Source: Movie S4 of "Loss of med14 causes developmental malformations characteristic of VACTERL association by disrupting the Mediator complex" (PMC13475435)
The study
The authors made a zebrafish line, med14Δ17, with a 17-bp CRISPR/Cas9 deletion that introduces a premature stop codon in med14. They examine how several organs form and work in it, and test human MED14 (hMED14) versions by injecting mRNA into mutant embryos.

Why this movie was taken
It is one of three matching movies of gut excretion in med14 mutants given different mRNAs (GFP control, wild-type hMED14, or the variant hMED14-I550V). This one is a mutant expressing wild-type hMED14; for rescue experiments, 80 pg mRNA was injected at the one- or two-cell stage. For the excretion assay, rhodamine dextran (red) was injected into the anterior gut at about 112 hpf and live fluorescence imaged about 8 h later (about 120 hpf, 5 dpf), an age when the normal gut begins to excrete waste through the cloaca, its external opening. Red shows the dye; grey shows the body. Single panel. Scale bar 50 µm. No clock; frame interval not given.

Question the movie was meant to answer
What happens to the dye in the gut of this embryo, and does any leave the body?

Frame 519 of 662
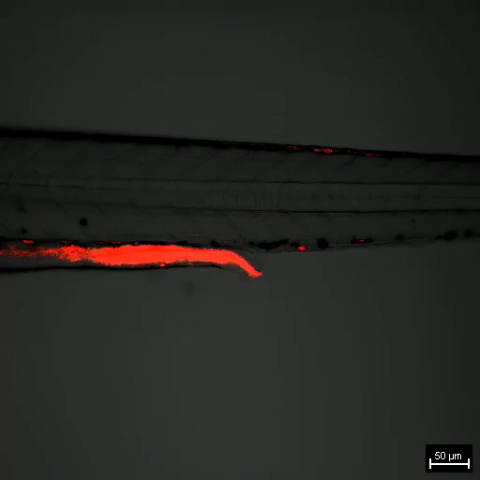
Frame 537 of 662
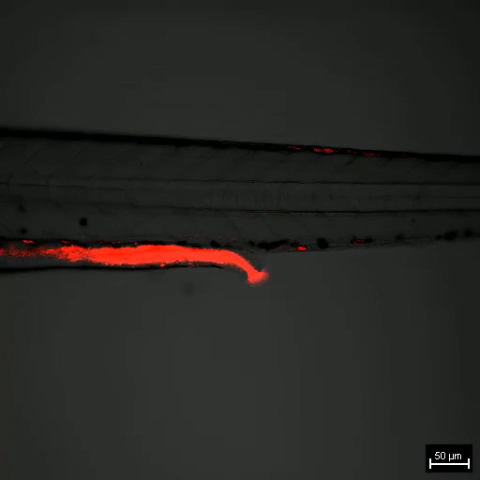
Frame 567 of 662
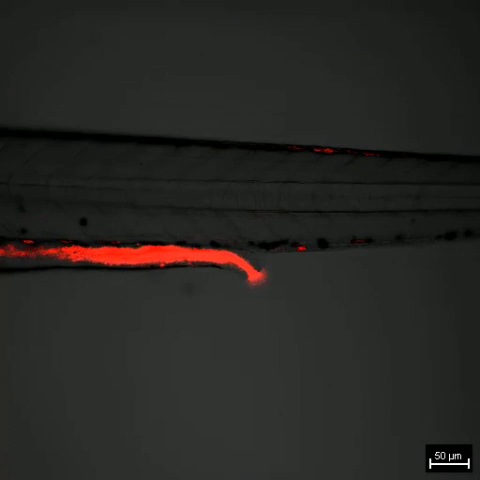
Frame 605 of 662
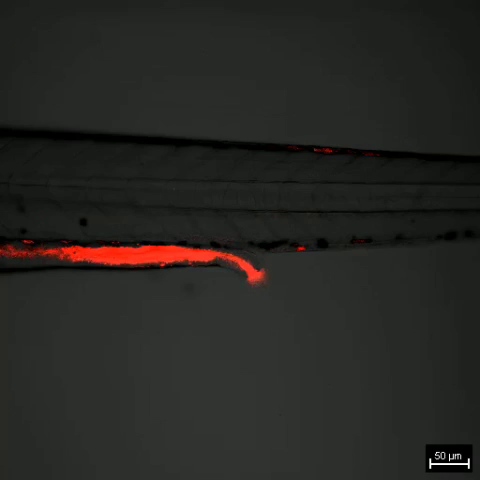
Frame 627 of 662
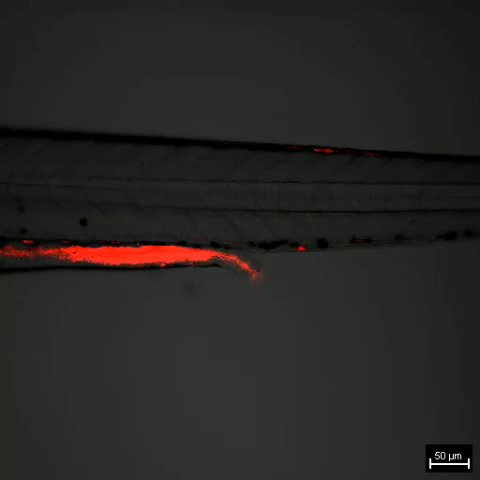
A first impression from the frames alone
A long final filling builds a cap beyond the body wall, which then vanishes without dye returning to the column: probable release of a small volume. Seen: the canal fills near 519. A cap wider than the canal forms by 525-537, persists to about 605-619 with a soft rim, then shrinks to a remnant by 627-638 and a faint fringe by 655. The main column stays thinner and does not regrow at its tailward end. Inference: some canal content left the body and diluted, so the outlet of this wild-type-hMED14 mutant is open. Every earlier filling ended in visible withdrawal. No detached clump is seen and most of the load stays, so this is a small loss and not bulk expulsion.

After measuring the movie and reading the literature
Rescued fish gut releases a little dye
Once in this movie, dye from the gut of a zebrafish mutant given normal human MED14 is pushed out through the vent and fades outside, so the outlet of this fish is open, as the paper itself reports and pictures.

What cannot be settled comes first: how much dye was lost, and whether none returned. The column is saturated, and earlier withdrawals that released nothing obvious fail to balance in the same way. Nor is a cloud seen travelling away; no red was found further into the water.

What can be seen is one small expulsion. The canal fills seven times in this movie, and in one of the seven, from about frame 523, strong red passes the resting lip margin. It spreads into a soft-edged cap, stays about ninety frames, and fades.

The best test of release against withdrawal is the order of emptying. In all five earlier withdrawals measured, the canal empties from the vent end inward and the hindgut does not shrink, as when content is drawn back. The last event is reversed: the hindgut end shrinks first, near 597, then the inner canal near 605, and the outer canal, lips and outside dye last, near 621. Content was therefore pushed outward. Whether muscle contraction did it is an inference.

Some measurements weaken the case without overturning it. Weak red outside the lips also appears at 327-333, at about half the later extent, so the faint halo is not proof by itself. Moving the lip line 5 to 10 pixels inward yields four to six episodes, so the count of one depends on where the body ends. The first reader's thinner column is true only of its tail end, which partly refills by the last frame. Late return of some dye is not excluded.

The controls agree, one fish each. The wild-type movie has three to seven larger releases, depending on threshold, which bloom and fade beyond the vent. The untreated mutant, the GFP-injected mutant and the I550V-injected mutant have none in the water beyond the vent, though a faint red reaches the vent region in the untreated mutant. Drift and background changes are too small to matter.

The paper already reports this. Figure 4C shows this fish with its cap, marked 4 of 5, beside GFP and I550V fish without one, and the text concludes that wild-type human MED14 but not I550V restores cloacal function. Figure 1F shows the wild-type jet. A similar dye test of cloacal opening exists for slc20a1a knockdown larvae.

So the outlet of this embryo is open. That hMED14 opened it rests on the paper's group counts, not on this movie. Weak or partial rescue is a possible reading, but without a clock, equal dye loads or more fish it stays a suggestion. The finding is real, correctly read, and not new.

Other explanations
1) Dye is drawn back (about 5% as the whole story). Against: emptying order is reversed relative to 5 of 5 true withdrawals, and the hindgut end shrinks rather than fills. For: mass balance unusable; the hindgut end starts to refill after about 640, so some late return is not excluded.
2) Dye inside everted lips or a closed membrane (about 2%). Against: soft rim, no bounding edge, likeness to wild-type jets. Single plane, so not excluded outright.
3) Drift, focus, saturation or compression (about 1%). Against: drift 0.05 px or less and steady background. These do spoil amounts.
4) Urine rather than gut content: wild type has a red side thread near the urinary opening, but this cap is continuous with the gut column.

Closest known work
PMC13475435 (opened; source): same fish, same conclusion; lacks timing and order of emptying. PMC7426641 (opened): in slc20a1a knockdown zebrafish at 4-5 dpf, red gut dye leaves the cloaca in controls and mild cases and is blocked in severe ones, with videos; same assay logic, different gene and dye loading. Left as new: only descriptive detail of one event. PMC11611181 and PMC11602112 (not opened): larval gut motility background.

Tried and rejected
Mass balance by area and red sum: fails equally in earlier withdrawals. First-guess boxes: noisy. Search for a distant cloud: nothing beyond compression blocks in this movie. Halo as sole proof of dilution: weakened, since half as much weak red appears at 327-333. Episode counts as a rate: depend on lip line and threshold, no clock. Haze behind the I550V vent: steady at 3.8-4.9, no event, origin unknown. S2 vent enlarged: faint red reaches the vent region but no jet.

